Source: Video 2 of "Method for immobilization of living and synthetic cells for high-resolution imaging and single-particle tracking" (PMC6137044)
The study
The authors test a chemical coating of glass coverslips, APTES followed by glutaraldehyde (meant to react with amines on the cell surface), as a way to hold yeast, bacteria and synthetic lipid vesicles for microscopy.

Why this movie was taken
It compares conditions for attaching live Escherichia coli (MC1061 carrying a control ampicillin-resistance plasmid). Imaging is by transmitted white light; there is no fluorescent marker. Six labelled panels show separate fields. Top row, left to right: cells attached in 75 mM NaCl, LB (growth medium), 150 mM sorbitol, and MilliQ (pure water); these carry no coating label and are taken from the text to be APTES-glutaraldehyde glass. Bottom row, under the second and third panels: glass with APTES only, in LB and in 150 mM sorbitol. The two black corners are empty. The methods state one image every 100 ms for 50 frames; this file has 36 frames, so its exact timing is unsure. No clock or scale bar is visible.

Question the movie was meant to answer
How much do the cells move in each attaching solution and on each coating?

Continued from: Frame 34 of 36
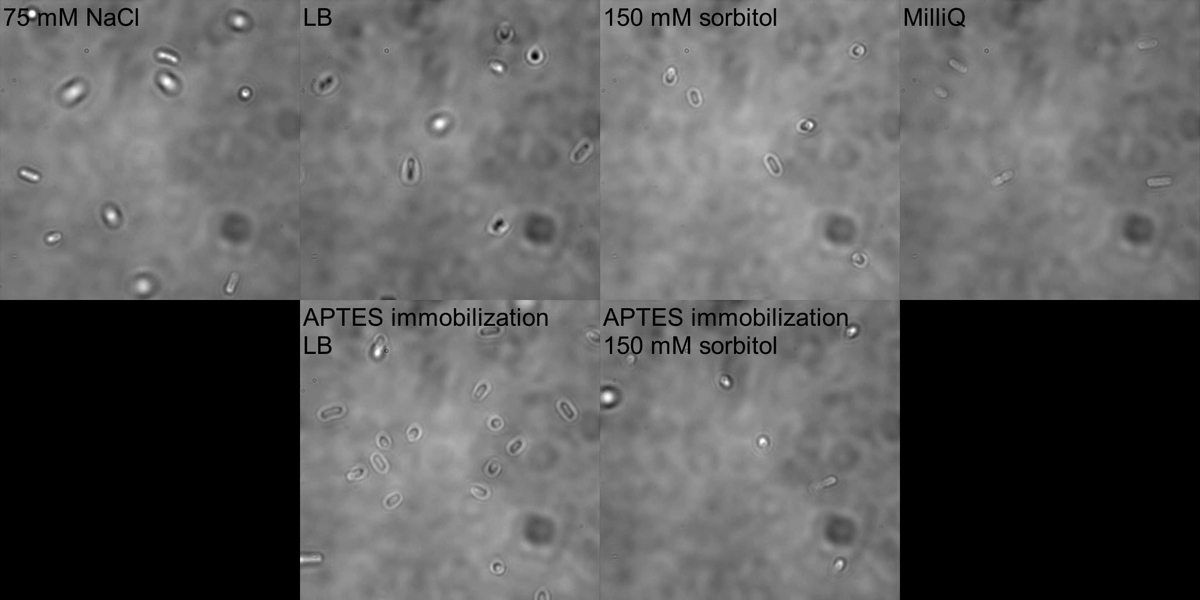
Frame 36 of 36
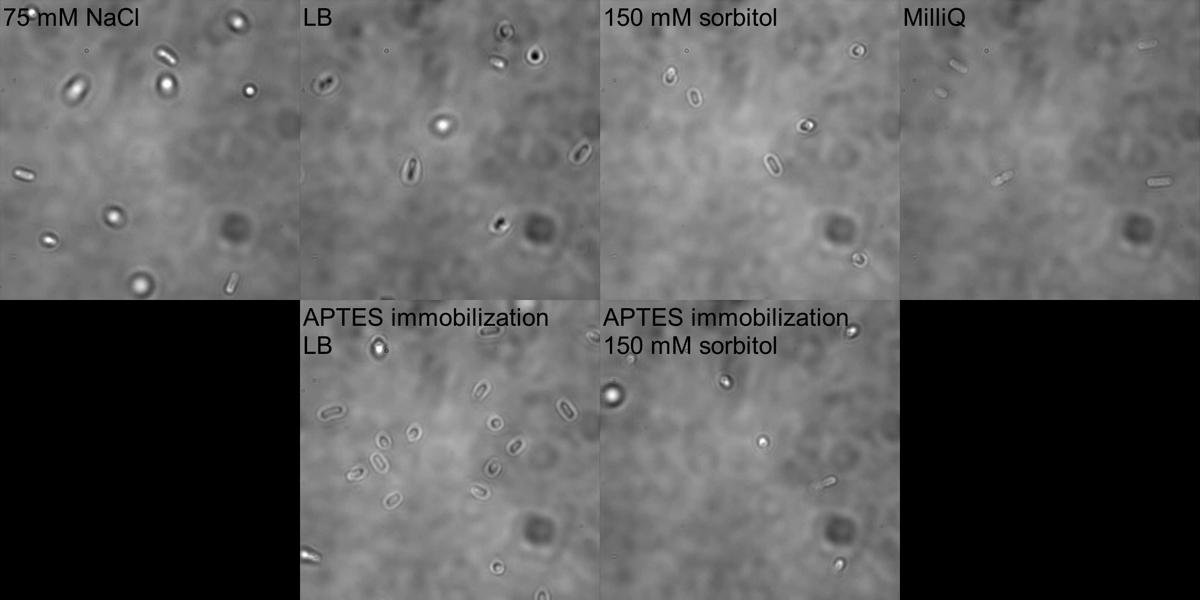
Loose cells are still turning and drifting at the end, so they have not visibly become attached. In NaCl, the thin left-hand rod shifts about a fifth of its length with little turning, while the lower-left rod turns on through level. The oval lower cell of the former pair becomes round, probably tipping onto a pole, as its neighbour turns separately. In LB, a bright compact cell turns and shifts, and the long central rod tilts a little further and then swings back by about 10 degrees, its centre nearly still, so it wobbles on a hinge rather than settling into a fixed pose.

On APTES alone in LB, the upper bright cell becomes compact and the left-edge rod tilts, while flat rods hold. The edge cell on APTES in sorbitol moves back into view.

Cells on coated glass in sorbitol and in MilliQ remain still. Over the whole movie the loose NaCl cells have wandered by up to a body length, in unrelated directions and with distances growing as in free diffusion, whereas still cells have kept their places to within a few hundredths of one. Overall, low ionic strength goes with firmer hold, but few cells, differing poses and unknown viability mean this cannot prove covalent bonding.

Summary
E. coli stays put on coated glass when charge attraction, covalent bonds, or both outweigh thermal jostling; salt and medium amines can weaken that hold. The 36 frames look like 50 images at 100 ms with 14 left out, because movement in several fields is larger at the same, regularly repeating steps; the movie then lasts about 4.9 s, not 3.5 s. By frame 5 (about 0.5 s), most NaCl cells and some in LB were shifting and tilting. By frame 19 (2.5 s), many had turned substantially, and two NaCl neighbours had drifted together; by frame 36 they had separated. Ten of eleven NaCl cells moved, several by half to one body length, with no preferred direction; the lower-edge rod held throughout. LB was mixed: five cells were loose, two pivoted on nearly still centres (the left-edge rod, which returned to its first angle, and the central rod, late), and an end-on cell never moved. On APTES alone in LB, sixteen cells stayed fixed while two bright ones drifted; a strongly blurred body at the upper edge, probably above the glass, drifted too. The six cells on coated glass in sorbitol and five in MilliQ kept their places to within a few hundredths of a body length. On APTES alone in sorbitol, only the left-edge cell moved.

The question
Partly answered. Movement was greatest in NaCl, mixed in LB, and undetectable in sorbitol or MilliQ on coated glass. On APTES alone, most cells held in both media, with two clear movers in LB plus one edge cell in sorbitol. Comparing frames 1, 19 and 36 shows this best. The difference between solutions is clear in these fields, but the benefit of glutaraldehyde is not: sixteen of eighteen sharply visible LB cells stayed fixed on APTES alone, against one fully fixed and two hinged of eight on coated glass, while the sorbitol fields differ by one cell. Single small fields, no replicates, inferred timing and an assumed top-row coating prevent ranking the chemistry or showing covalent bonding.

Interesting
First, the loose cells behave like unattached bodies diffusing near the glass. Mean squared displacement rises almost in proportion to time for most of them (exponents near 1), neighbours' steps are uncorrelated, and one well-resolved NaCl rod turns at about the rate expected of a free 2.5 µm rod. In other work, adhering cocci mostly vibrate by tens of nanometres, with exponents far below 1 (PMC5491521). Fairly sure for NaCl, but five seconds cannot exclude long, slack tethers, and the right-edge LB cell may be tethered. Test with longer tracks, gentle flow and flagella-less mutants.

Second, pose does not decide hold. End-on or compact cells stay fixed in LB, in sorbitol and on APTES alone, so a polar contact can suffice; elsewhere, glutaraldehyde-coated glass also holds rods upright (PMC13748617). The fixed and mobile neighbours on APTES alone in LB may differ in surface charge or in whether they had landed at all. Sure of the split, unsure of its cause. Test by following cells as they land, with surface-charge measurements and lipopolysaccharide mutants.

Third, MilliQ cells are faint from frame 1 onward. Water entry and solute release through mechanosensitive channels, or membrane damage, could lower their refractive index. Low confidence, since focus and pose also matter. Test with quantitative phase imaging, propidium iodide, regrowth and channel mutants.

